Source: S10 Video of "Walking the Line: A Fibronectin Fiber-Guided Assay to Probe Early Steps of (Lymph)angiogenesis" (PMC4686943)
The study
The authors coat microcarrier beads with a confluent layer of human endothelial cells, place them on single manually pulled fibronectin fibers lying on a transparent silicone sheet, and film how cells leave the beads, with or without VEGF growth factors.

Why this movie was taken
It is one of two example movies used to follow a pair of neighbouring cells on a fiber. The cells are human dermal lymphatic endothelial cells (LEC), without added VEGF-A. Cells and fiber are unlabeled; the image is phase contrast (10x objective), so grey levels do not report any marker. Single panel, no labels on structures. Beads and fibers were incubated together for 6 h before filming; images were taken every 10 min and the best-focused of four z-planes was kept. The printed timer (hours:minutes) runs from 00:00 to 03:50; its zero is the start of this clip, and its relation to the start of filming is not stated. Scale bar 50 µm.

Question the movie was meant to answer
How do two neighbouring cells on the same fiber behave relative to each other over time?

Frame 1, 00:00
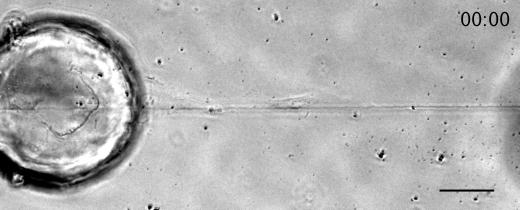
Lymphatic endothelial cells coat the bead as a monolayer, held together by junctions such as VE-cadherin and gripping the surface through integrins. The fibronectin fiber running from under the bead offers a narrow adhesive track, a simplified stand-in for the matrix strands that guide sprouting. In other work, endothelial cells bind fibronectin through α5β1 and αv integrins (PMC4373772), push forward by actin polymerization at the front and pull up the rear by actomyosin contraction; a strand this thin favors elongated cells moving along one axis. The assay asks whether two neighbors on this track stay coupled, follow, separate or reverse, here without added VEGF-A.

Exit from the bead has already begun, as expected after at least 6 h of contact. Thin, stretched cell material lies along the fiber beside the bead, with a small pale oval holding a few dark spots at the bead rim, probably a nucleus with its nucleoli. A second slender body with a raised, oblique edge and its own pale oval lies roughly 145 µm out; these are probably the pair. Their boundaries are too faint to tell whether they touch, and one frame cannot give direction. Beneath the bead, a curved, finely ruffled line is probably the margin of a cell spreading around the contact site. The dark rim at the fiber's far end is probably another bead.

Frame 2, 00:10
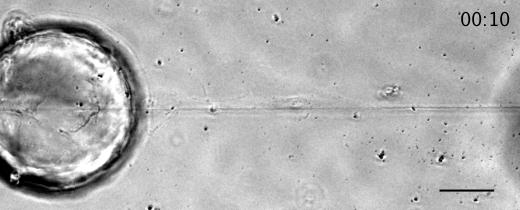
The outer cell on the fiber changes shape without clearly moving: its oblique edge has settled into a low, lens-shaped profile along the track, and its body stays within a few microns of its earlier position. This fits protrusion and retraction nearly in balance, as when a weakly anchored lamella folds back while adhesions along the fiber hold. Nearer the bead, the thin cell material now shows fine oblique lines flanking the fiber, probably edges of a lamella that reaches sideways to the silicone, though wrinkling under traction could look similar. The gap between the two cells is still unresolved, so contact between them cannot be judged.

Beneath the bead, the ruffled margin is remodelled. Its upper arm is no longer visible and its lower end is shorter, while its tip stays at the fiber. The cell probably keeps its hold there as unsupported edges withdraw, but a focus change could also hide parts of the margin. The rounded body newly present off the fiber probably drifted in.

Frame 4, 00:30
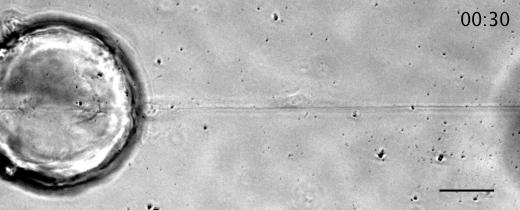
The outer cell holds its station while its unsupported edge keeps cycling. The low profile along the fiber lifts off as a separate rim by 00:20 and is an oblique, raised edge again at 00:30, while the body shifts only a few microns. This strengthens the reading of ruffling: actin pushes out a lamella that probably finds little to grip beside the strand, so it folds up and falls back without moving the cell.

Near the bead, the fine oblique lines fade and a small arc-shaped edge appears briefly beside the fiber, then is gone by 00:30. Such quick turnover favors transient lamella edges over lasting wrinkles, though the chosen focal plane also matters. Contact with the outer cell remains unresolved.

Under the bead, the long lower margin shortens and straightens toward its anchor at the fiber, while a short arm is visible above it. Probably contractility draws in poorly attached membrane while fibronectin adhesions hold. The rounded body off the fiber has gone, as expected of loosely attached material.

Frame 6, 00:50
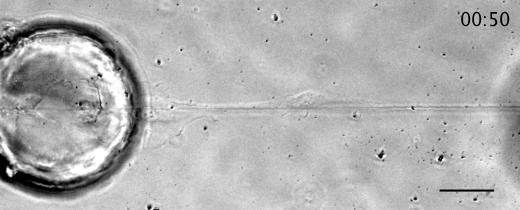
The cells beside the bead switch from local ruffling to spreading. A small oblique lamella appears on one flank of the fiber at 00:40, and by 00:50 a long, curved edge reaches roughly 60 µm from the bead, probably the follower cell spreading onto the silicone while holding the fiber. A thin raised rim also runs along the strand toward the outer cell; it could be the follower's protrusion or the outer cell's tail, so contact is possible but unproven.

The outer cell holds position until 00:40, then its raised body shifts about 10–15 µm away from the bead and broadens into a lower mound. This is its first clear displacement, probably protrusion ahead outpacing retraction, though one step does not establish persistent migration or a response to its neighbour.

Under the bead, the upper margin returns as a long arc on both sides of the fiber, its outermost point almost fixed. My earlier emphasis on withdrawal was too strong; cycling protrusion or refocusing fits better.

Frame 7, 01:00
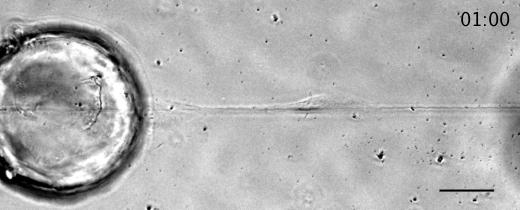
The follower's lamella on the silicone fails to last: the long curved edge beside the fiber at 00:50 is gone by 01:00, leaving a short oblique remnant near the bead and a low, tapering profile along the strand. My reading of a switch to spreading was therefore premature; this is more likely another protrusion that lacked durable adhesion and was withdrawn, although a focus change could also hide a thin edge.

The outer cell keeps the ground it gained. Its mound becomes a sharper, roughly triangular body with a long taper pointing away from the bead, and its crest lies only slightly farther out. Actomyosin tension between adhesions along the fiber could draw it into this shape, but further net migration is not established. The raised rim between the two cells is stronger and now runs without a visible break from the outer cell's bead-facing flank to the low profile near the bead. It could be the outer cell's stretched tail, the follower's protrusion, or both in contact; no junction shows which.

Under the bead, the margin's lower arm lengthens into a smoother arc while its point on the fiber stays fixed, consistent with adhesion there and renewed protrusion alongside.

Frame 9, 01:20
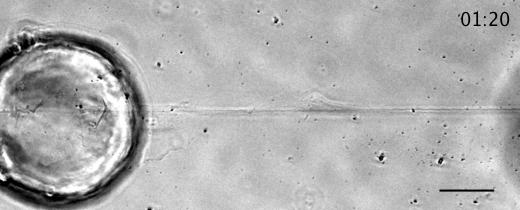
The outer cell edges outward and probably lets go behind. Its body lies roughly 5–10 µm farther from the bead than at 01:00. At 01:10 its bead-facing flank sweeps up into an oblique edge, still joined to the long raised rim that runs toward the follower; by 01:20 that rim stops about 60 µm short of the body, and the cell's dark flank is drawn out along the fiber ahead. Rear release together with outward extension fits a slow migration step away from the bead. Whether the lost connection was the cell's own tail or a link to its neighbour cannot be seen.

The follower probably moves its spreading to the other flank of the fiber. A small lamella rises beside the bead at 01:10 and is gone by 01:20, when a thin, ragged edge extends about 50 µm over the silicone opposite. Earlier lamellae there did not last. The spotted oval that is probably its nucleus stays at the bead rim.

Beneath the bead, the margin's upper arm is lost and its lower arm straightens into a chevron. Its tip has crept roughly 5 µm outward, so the point I called fixed is better read as a slowly shifting adhesion site near the fiber. The bead shifts about 8 µm sideways.

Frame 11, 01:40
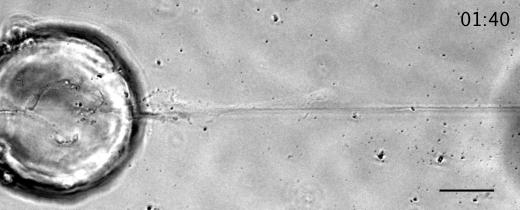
The bead-side cell's body now comes onto the fiber. By 01:30 the silicone lamella has gone and a dense spindle reaches about 40 µm out along the track, probably the follower contracting onto fibronectin. It encloses a pale oval with two or three dark spots, like the probable nucleus that sat at the bead rim before, so this looks like a whole cell body leaving the bead. By 01:40 the spindle has thinned, with granules flanking the fiber. These may be vesicles in a flattened cell, though small blebs or residue left by retraction are possible.

At 01:40 an oblique line curves off the strand at the follower's outer end and could pass for a bent fiber. The strand farther out has not moved, and a similar oblique line lay beside the strand at 01:20, so it is more probably the follower's concave margin running onto the fiber; bending under load is not shown. The bead swings about 8 µm sideways between 01:30 and 01:40. Uneven pulling by attached cells or passive rocking could cause this.

The outer cell flattens almost out of view at 01:30, then raises a faint lamella a few microns beyond its 01:20 position, some 20–25 µm farther out than at 00:00. It has paused rather than gone back. Contact remains unproven.

Under the bead, long arched margins appear by 01:30 and the lower one breaks into beaded fragments by 01:40, suggesting rapid extension followed by partial collapse.

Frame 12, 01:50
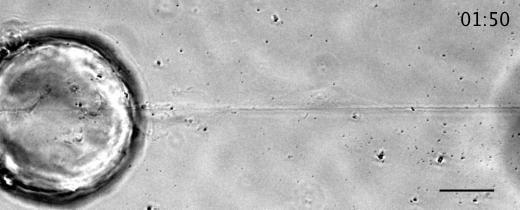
The follower flattens and settles just off the bead. The dense material on that stretch thins, and the pale, spotted oval that is probably its nucleus now lies about 20 µm from the bead rim beside the fiber, bordered by a shallow dark flank. The cell has therefore probably relaxed its contraction and spread rather than withdrawn into the monolayer. Most of the granules that flanked the strand are gone, and a pair of dark ones remains about 40 µm out. Such brief granules look more like blebs or retraction remnants than lasting vesicles.

The strand is again visible as a straight line close to the bead, with the follower's margin running obliquely beside it. The bead has moved about 5 µm back the other way, consistent with rocking.

The outer cell again raises a low, broad mound at its 01:40 station, with no clear net advance and no visible contact with its neighbour.

Beneath the bead, the long arch shortens into a straight, oblique arm still rooted at the fiber, and the beaded fragments dwindle, consistent with retraction toward the fibronectin anchor.

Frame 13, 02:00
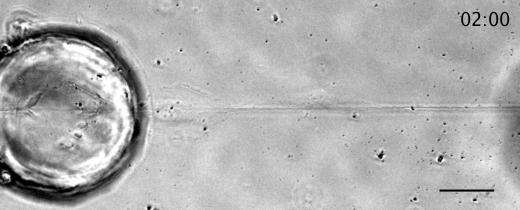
The cell beside the bead spreads on both flanks of the strand. An oblique lamella edge reaches about 60 µm from the bead on one side and fainter edges lie on the other. Its pale, spotted nuclear oval lies a few microns farther out than at 01:50, so actin protrusion now probably outweighs contraction while the body inches along the fiber. Earlier lamellae on the silicone were short-lived, so this need not be durable anchorage.

The outer cell looks slightly denser along the fiber, but its crest and nuclear region stay within a few microns of their earlier place, so it is holding station. A low rim runs between the two cells, but contact remains unproven.

Beneath the bead, long margins now converge on the fiber in an outward-pointing wedge, probably a cell spreading with its tip on fibronectin. Farther back, the oblique arm opens into a narrow loop, consistent with a folding lamella. On the bead's shoulder, a cell bulges into a rounded protrusion, perhaps a bleb or loosening cell.

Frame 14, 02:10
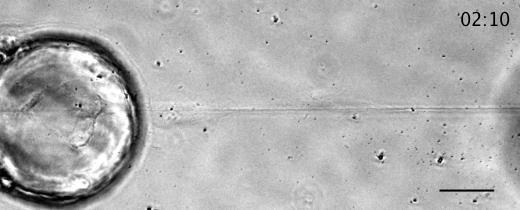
The bead-side cell withdraws its latest spread but keeps its body on the track. The oblique lamella that reached along one flank of the strand is gone, leaving a low tapering edge on the other flank, with the pale, spotted nuclear oval lying between that edge and the fiber. This supports the earlier suspicion that these silicone protrusions lack durable adhesion and fail within about 10 minutes.

The bead shifts sideways by roughly 6 µm while the strand outside stays straight, so uneven pulling by attached cells or simple rocking can move it without loading the fiber visibly. The bulge on its shoulder is lower and less prominent, probably through rolling or retraction.

Beneath the bead, the long arm of the wedge disappears and a branched, kinked margin forms near the fiber, with one limb running away from it. This may be a retracting edge held at a few adhesions, or the meeting line of two cells. Farther back, the loop closes into a thick fold.

The outer cell flattens at its old station, without clear advance or proven contact.

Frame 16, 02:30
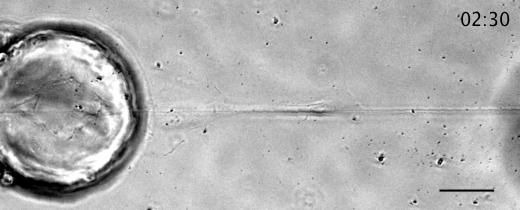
The outer cell pulls itself together, then lengthens back toward its neighbour. Flat at 02:10, it becomes a dense spindle at its old station by 02:20, with ruffles along one flank. By 02:30 those ruffles have merged into a thin oblique edge and its dense taper reaches farther toward the bead, though the crest barely moves. Contraction followed by elongation along fibronectin adhesions would explain this, but it is not a reversal.

The bead-side cell extends a lamella on one flank by 02:20, which is mostly gone by 02:30 as a short edge appears opposite. Its longer sloping margin persists and joins the strand near the outer cell's taper, so contact looks more plausible but remains unproven. The oval beside this margin, with three or four dark spots that keep their arrangement, is probably the cell's nucleus and nucleoli. It lies about 20 µm farther from the bead than at 01:20, so the follower has advanced outward while its neighbour stood still.

Beneath the bead, a broad ruffled arc replaces the branched margin, then breaks into thin straight edges, while a wedge re-forms near the fiber, suggesting a favoured adhesion site. The bead shifts sideways by roughly 9 µm after 02:20 without visibly bending the strand, again favouring rocking.

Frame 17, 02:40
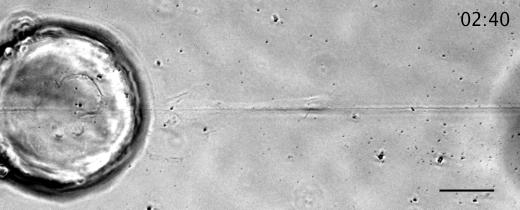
The bead-side cell shifts its spreading to the other flank of the strand. The long sloping margin that joined the fiber near its neighbour is gone, and a short oblique lamella, roughly 25–30 µm long, rises opposite. Losing that margin weakens the case for contact. The nuclear oval with its nucleoli hardly moves along the fiber as the margin disappears, so the body holds its place while its edges cycle. Two dark specks nearby that have not moved since the start are debris on the silicone.

The outer cell flattens again: its dense spindle shrinks to a short core lying about 4–5 µm closer to the bead, with a thin taper still directed that way. Elongation toward the neighbour has not clearly become migration; contraction has probably eased.

Beneath the bead, the wedge and straight edges give way to a smooth arc about 40 µm across on one side of the fiber, probably a lamella spreading on the silicone, with short edges beside the strand. The bead moves only about 2 µm toward the outer cell, while a loose-looking cell bulge enlarges on its shoulder.

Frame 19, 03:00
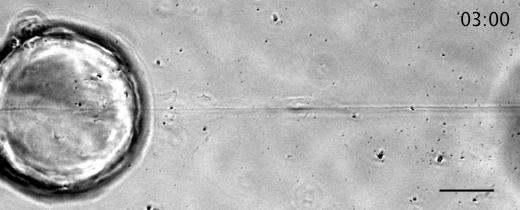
The outer cell moves toward its neighbour. Its dense core and the ruffled edge beside it travel about 13–14 µm bead-ward along the fiber between 02:40 and 03:00, most of it in the second ten minutes. Because core and edge travel together, this looks like body translocation rather than the earlier stationary reshaping. The bead-ward taper seen before may have supplied adhesions for actomyosin to pull against. Neither attraction nor contact is shown.

The bead-side cell fans out at 02:50, with margins on both flanks converging on the strand toward the outer cell. By 03:00 those slopes fade, leaving short edges on both flanks, so the spread is again transient. A dark granule beside its nuclear oval shifts a few microns toward the fiber and back together with the oval, so it is probably carried inside the cell. The oval itself slips a few microns bead-ward.

Beneath the bead, the arc hooks in to the fiber, then disappears, leaving short edges near it; this is probably retraction, though focus may contribute. The bulge on the bead's shoulder persists.

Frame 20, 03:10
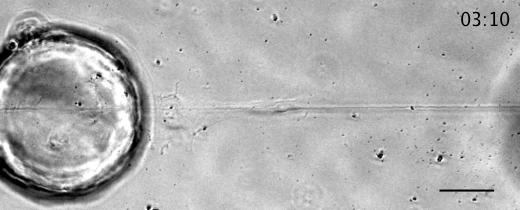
The outer cell now clearly travels toward its neighbour. Its dense core moves another 16 µm or so bead-ward along the fiber in 10 minutes, more than in the previous 20, and its raised edge stretches into a long slope reaching some 30 µm ahead of the core. Front extension with the body following fits actin protrusion along fibronectin and actomyosin hauling the cell forward. It has now come back about 35 µm since 02:30, more than it had moved outward, so this is a true reversal. The cause, whether neighbour cues or chance repolarization, cannot be read here.

The bead-side cell raises ragged, branched edges on both flanks close to the bead, probably folding lamellae partly held at scattered adhesions, while its nuclear oval stays nearly in place. The space between the cells is narrowing, but a faint junction could be missed, so contact remains unproven.

Beneath the bead, only short edges near the fiber remain, and the shoulder bulge persists.

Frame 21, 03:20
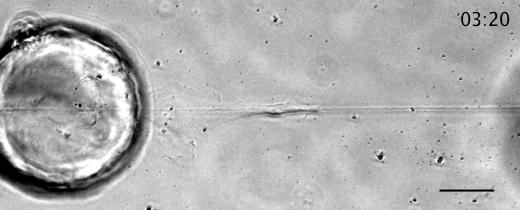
The outer cell slows and tightens along its track. Its ruffled body gathers into a dense, smooth spindle about 65–70 µm long, with the thickest part perhaps 5–8 µm nearer the bead. The outward end stays stretched along the fiber, so this is more elongation under tension than another full step. Actomyosin is probably tightening between adhesions at both ends before the rear lets go. The raised front slope shrinks, while a fine taper curves off the fiber's other flank toward the bead.

The bead-side cell loses its branched edges near the bead and shows faint, ragged margins farther out, roughly 40 µm from the bead on one flank and slightly more on the other. With the outer cell's taper reaching into the same stretch, contact is more plausible than before, but no junction is visible.

Beneath the bead, an oblique edge beside the fiber lengthens and a small hooked edge forms opposite, consistent with renewed ruffling. The bead shifts about 5 µm sideways without bending the strand outside it, again suggesting rocking.

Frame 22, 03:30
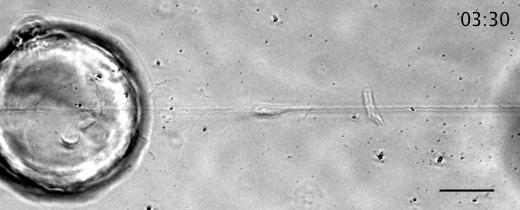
The outer cell draws its body farther toward its neighbour as its earlier tension eases. Its thickest part lies about 10 µm closer to the bead, its dense outward end has thinned, and a raised mound, probably over its nucleus, forms beside the fiber at its bead-facing end. This fits continued body translocation with the rear giving way. The curved taper that reached toward the bead has largely gone, so the case for contact weakens.

About 90 µm farther out, a sharply outlined, flake-like object some 40 µm long lies across the fiber. Nothing links it to either cell, and no cell was visible there ten minutes earlier, so it is most probably drifting debris rather than a protrusion; it says nothing against the reversal.

The bead-side cell loses its farther margins, keeping short branched edges near the bead. Beneath the bead, the hooked edge gives way to a thicker fold, probably a collapsing ruffle, with a new rounded profile nearby.

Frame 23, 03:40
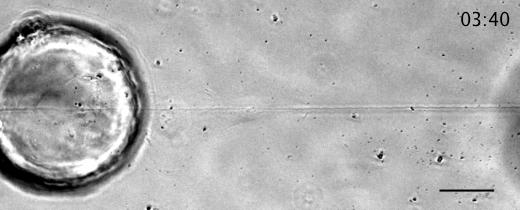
The outer cell flattens but carries on toward its neighbour. Its dense body is gone, leaving a faint pale patch on the fiber, probably over its nucleus, and a faint oblique edge about 35–40 µm long that slopes off one flank toward the bead. Both lie about 10–15 µm closer to the bead than the body did at 03:30. Relaxed contraction and spreading would thin the cell this way, as in its earlier flat phases, and here they accompany movement. The two nuclear regions are now about 80 µm apart, against roughly 140 µm at 00:00.

The flake-like object farther out has vanished without trace, as expected of loose debris.

The bead-side cell probably raises the finely striped edge seen on the opposite flank, roughly 55–60 µm from the bead, while its own nuclear oval remains about 20 µm from the bead rim. No junction with the outer cell is visible.

Beneath the bead, the thick fold and rounded profile disappear while an arched margin rooted at the fiber becomes clearer, again favouring fibronectin as the lasting hold. Fiber and granules stay sharp, so defocus alone is unlikely, though a changed focal plane may hide raised edges. The bead rocks about 5 µm sideways.

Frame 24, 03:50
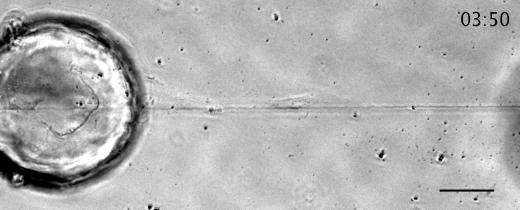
This frame gives no new information about the cells: it is the opening image again under a later clock reading. Both cells, the margin beneath the bead and the shoulder bulge are exactly as at 00:00. No living pair would reproduce every ruffle, and an outer cell moving at up to about 16 µm in 10 minutes would not regain its starting shape and place in one interval.

The last real view of the pair is therefore 03:40. There the outer cell was flat and had come back to about 100 µm from the bead rim, with the bead-side cell's nuclear oval about 20 µm from the rim and no junction visible between them. Whether the outer cell went on to meet its neighbour, stopped or turned again is not recorded.

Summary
Lymphatic endothelial cells coat the bead and use the fibronectin strand as a narrow track, probably gripping it through integrins and moving by actin protrusion and actomyosin contraction. The outer cell moved 20–25 µm outward between 00:40 and 01:30, mostly in one step by 00:50, and its long raised rim toward the bead broke off by 01:20. It then held station until 02:30, mostly flat and then as a dense spindle. From 02:40 to 03:40 it travelled about 65 µm bead-ward, fastest around 03:10 (about 16 µm in 10 minutes), ending some 45 µm inside its starting place. The bead-side cell came onto the strand as a dense spindle at 01:30, then flattened; its probable nucleus, an oval with a few nucleoli, moved about 20 µm outward from the bead rim by 02:30 and slipped back 5–10 µm by 03:40. Its lamellae on the silicone mostly vanished within 10–20 minutes.

The image at 03:50 is the opening image repeated; the companion clip of another pair ends in the same way. The record therefore ends at 03:40, and 00:00 stands as a true start.

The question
The neighbours shared direction only loosely and their spacing changed. The outer cell moved out first, so the nuclei went from about 140 to nearly 160 µm apart by 01:20. The bead-side cell then followed while its neighbour stood still, bringing the distance back to about 140 µm by 02:30. Finally the outer cell reversed while the bead-side cell slipped back slightly, leaving about 80 µm at 03:40. The reversal is clear; whether the cells went on to meet is not recorded. Contact looked most plausible at 01:00–01:10, when a continuous raised rim spanned the gap, and again at 02:30 and 03:20, but no junction was resolved, so coupling is unproven. In the companion clip the pair makes net outward progress, so turning back is not the rule.

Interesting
1. The outer cell turned back about when the bead-side cell stopped advancing. On one-dimensional tracks, contact inhibition makes colliding cells move apart (PMC3773336); here the cell approached its neighbour, so simple repulsion does not explain the turn. Tension through a thin link, a diffusible cue or chance repolarization all remain possible, and this is one pair. Test with membrane and VE-cadherin labels, laser cutting of the link, and comparison of many pairs with lone cells.

2. The outer cell alternated between flat phases (01:30–02:10, 03:40) and dense ones (02:20, 03:20), and condensed at 02:20 just before it travelled. This could reflect pulsatile RhoA–actomyosin contraction that first builds tension and then moves the body. Confidence is moderate: focus selection and 10-minute sampling could distort it. Test with faster imaging, a myosin or RhoA reporter and ROCK inhibition.

3. Margins beneath the bead repeatedly returned to the fiber, while silicone lamellae vanished. Fibronectin may stabilize protrusions that bare silicone cannot; in fibroblasts, fibronectin confines and steadies lamellipodia, with fewer protrusion–retraction cycles than on vitronectin (PMC4796868). I am fairly confident of the pattern, less of the mechanism. Test with fibronectin-coated silicone, α5β1 blockade, and labelled paxillin for adhesion lifetimes.

